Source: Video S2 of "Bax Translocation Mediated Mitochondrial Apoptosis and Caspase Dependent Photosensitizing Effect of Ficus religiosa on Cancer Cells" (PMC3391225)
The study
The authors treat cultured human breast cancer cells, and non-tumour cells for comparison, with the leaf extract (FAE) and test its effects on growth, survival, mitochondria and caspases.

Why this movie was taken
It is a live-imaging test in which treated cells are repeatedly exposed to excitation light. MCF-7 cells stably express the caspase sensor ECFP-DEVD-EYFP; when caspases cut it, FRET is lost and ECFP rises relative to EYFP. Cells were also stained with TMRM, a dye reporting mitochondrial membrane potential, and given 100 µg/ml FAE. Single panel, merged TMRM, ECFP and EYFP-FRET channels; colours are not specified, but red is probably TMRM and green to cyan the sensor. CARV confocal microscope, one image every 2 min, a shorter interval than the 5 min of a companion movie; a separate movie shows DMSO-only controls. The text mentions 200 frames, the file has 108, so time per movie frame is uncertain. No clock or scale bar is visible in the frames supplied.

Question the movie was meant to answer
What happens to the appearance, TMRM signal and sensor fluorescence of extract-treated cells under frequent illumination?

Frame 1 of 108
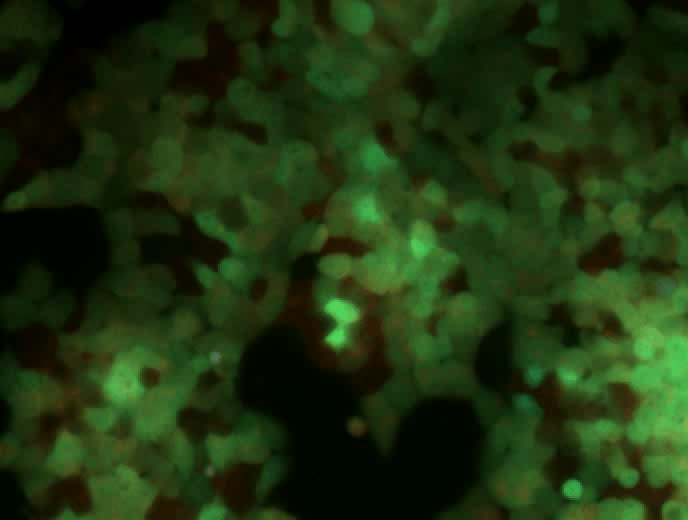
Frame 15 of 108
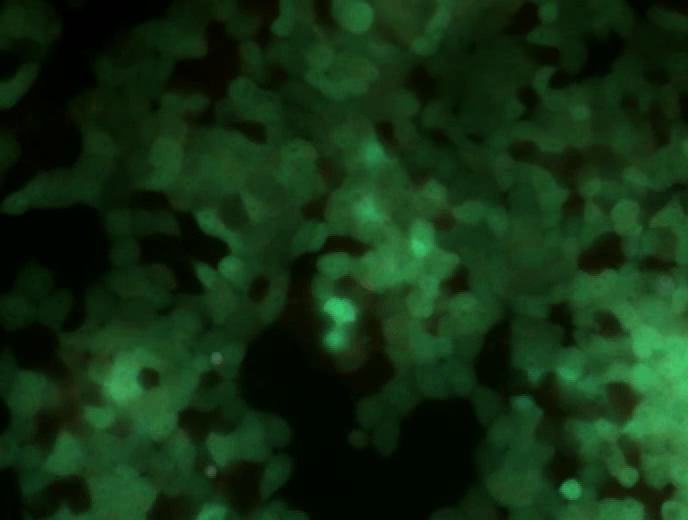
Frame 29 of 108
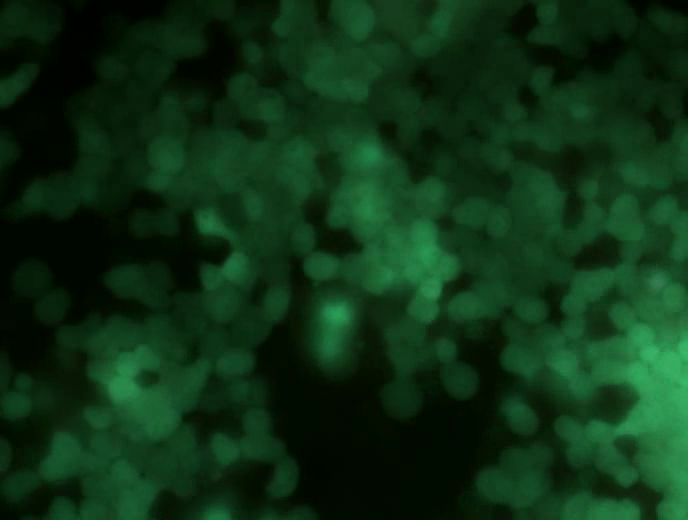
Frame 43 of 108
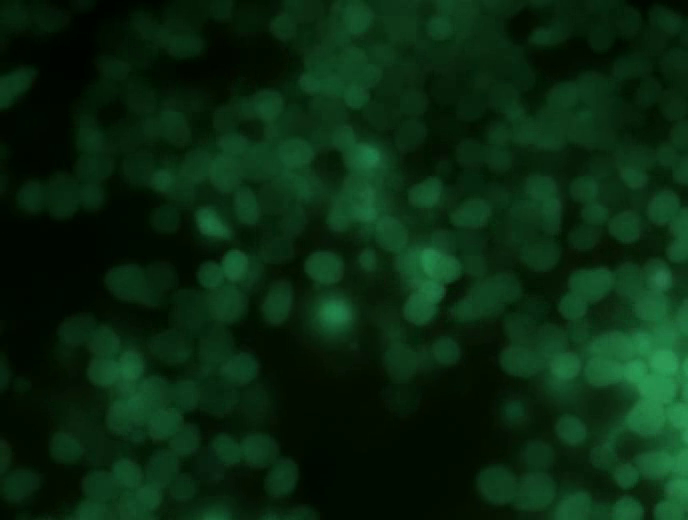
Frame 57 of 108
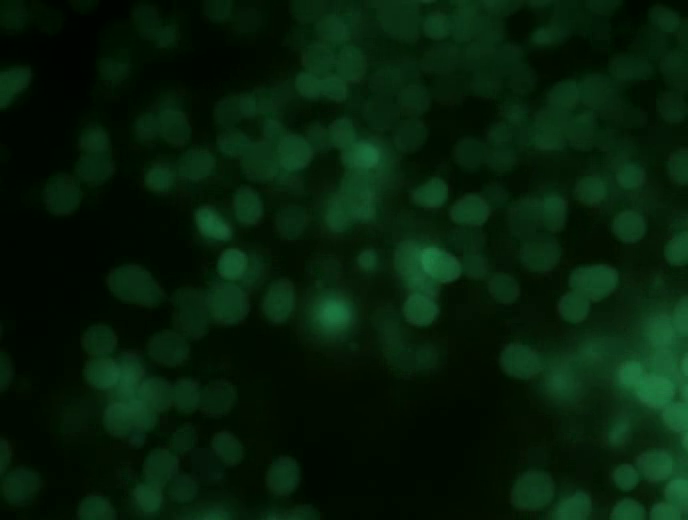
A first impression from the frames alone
Sensor loss may scale with the number of light exposures, suggesting photosensitization by extract. Seen in this movie: sensor falls to about half near frame 57, nominally 110 min. The earlier notes put the 5 min extract movie at half by about 245 min, after a similar number of exposures (about 57 versus 50), while DMSO cells at 2 min stay spread. Known: leaf acetone extracts can contain chlorophyll-derived photosensitizers, and TMRM can generate oxidants when excited. Inference: extract and light may act together, so cytotoxicity in the movie may overstate dark toxicity. TMRM loss does not follow the same scaling, suggesting that depolarization and lysis have different causes. The time base is uncertain and there is one field per condition.

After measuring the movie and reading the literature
Extract-treated cells die by light exposures, not minutes
In one field each, breast cancer cells given a fig-leaf extract lost their fluorescent protein after about the same number of camera exposures whether photographed every 2 or every 5 minutes, which the source paper already reports as light sensitization, while a mitochondrial dye faded closer to clock time.

What cannot be tested comes first: there are no dark cells, no extract without TMRM, no graded light, and one field per condition.

Within that limit the observation holds. Mean sensor signal falls to half at frame 58 when cells are imaged every 2 min and frame 60 when imaged every 5 min, about two hours against five. Equal exposures fit better than equal minutes (rms 0.045 against 0.39). With each field cut into blocks, this holds for 15 of 16 and 13 of 13 blocks, and for 192 of 208 pairs. DMSO cells imaged at 2 min keep 97% of their sensor, and 0 of 502 tiles reach half. Figure 6 stills match the movies at about 30 and 12 frames per hour, so the time base is sound.

Bleaching alone does not explain it. Sudden drops occur in 85 of 97 tracked positions at 5 min and 92 of 151 at 2 min, with cells vanishing one by one. The scaling is approximate: on cell tiles the interval is 0.85-0.95, not 1; drops come at median frame 46 against 55; 59 of 151 cells show no clear step; and survivors fade to 75-80%.

The best reading is that extract and light act together. Good viability at 24 h without repeated imaging agrees (Fig 1C). Seen is loss of sensor; membrane rupture is inferred, and the absorbing molecule is untested. TMRM is a documented photosensitizer and could take part.

This is the authors' own conclusion, from the same movies. They shortened the interval for this test and wrote that cell loss 'correlated well with the frame number rather than the timing of the FAE treatment'. Their Figure 8 leaves the mechanism open. Only the quantitative overlay is added here.

What I did not find compared in the paper is TMRM timing. With bleed-through removed, TMRM reaches 25% at about 30 and 42 min, and 10% at 60 and 66 min. Clock time beats exposure count in 29 of 29 blocks. Red is also already diffuse at frame 2 with extract, unlike DMSO. Early depolarization followed by wash-out into a weaker dye bath could explain this without repeated light. But the fitted stretch, 0.29, is not the 0.4 of pure clock time, denser blocks fade later (r=0.81), and delay before imaging is unknown. Different timing does not prove different causes.

The blue/green rise at 2 min does not repeat at 5 min. The decisive test is a part-lit dish, with and without TMRM.

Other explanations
1. Sensor photobleaching. For: it would scale with frames; survivors fade to 75-80% by frames 81-87, and 59 of 151 cells in this movie lack a clear step. Against: DMSO keeps 97% green over 108 exposures; most cells drop suddenly. About 5% as main cause.
2. Ordinary toxicity in minutes, with density, batch or delay before imaging giving a chance match. For: one field each, coverage 0.76 versus 0.36. Against: clock time fits better in only 1 of 29 blocks, half-frames do not depend consistently on coverage (r=0.45 and -0.34), and viability without imaging is high at 24 h. About 15%.
3. Which sensitizer: the authors suggest extract removes antioxidant defence against imaging-made radicals; TMRM is itself a photosensitizer, yet DMSO cells with TMRM survive. Versions of the best explanation; untested.
4. Detachment or focus change instead of lysis. Drift is small, sharpness dips mid-movie. It may contribute; no membrane dye rules it out.
5. TMRM fading is wash-out from 200 nM loading to a 20 nM bath (Methods) after early depolarization. For: red is already diffuse at frames 1-2 with extract (local contrast 0.06 versus 0.17-0.18 in DMSO), and denser blocks fade later (r=0.81). Against: defocus or compression could blur red, though green contrast is alike.

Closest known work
PMC3391225 (source, opened) is nearest: same claim from the same movies. Left as new: only the quantitative overlay and the TMRM timing comparison.
PMC8533469 (opened): TMRM with green light kills glioblastoma cells; same dye, no plant extract.
PMC2939899 (opened): chlorin e6 derivatives plus light; potential falls in seconds and the plasma membrane opens in 3-4 min, both after light; here dye loss follows the clock more nearly.
PMC10609551 (opened): leaf pheophorbides kill MCF-7 and other cells more under light; isolated compounds, another plant.
PMC7404986 (opened): Parthenium leaf extract more toxic with UV-A; no live imaging.
PMC2394333 (search summary only): Pc 4 photodynamic therapy and Bax in MCF-7c3 cells.

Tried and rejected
Duplicate frames, saturation and drift were set aside as causes. Clock-time rescaling of sensor loss was fitted and fits worse. The close match of step medians in a check was withdrawn: it used unequal search windows, and the matched search gives 46 and 55. The sensor colour ratio does not repeat: blue/green rises from 0.34 to 0.48 by frame 31 at 2 min, falls from 0.31 to 0.24 at 5 min, and stays at 0.28-0.29 in DMSO; merged, compressed colours cannot give a FRET ratio. One script failed to print and was rerun as a check.

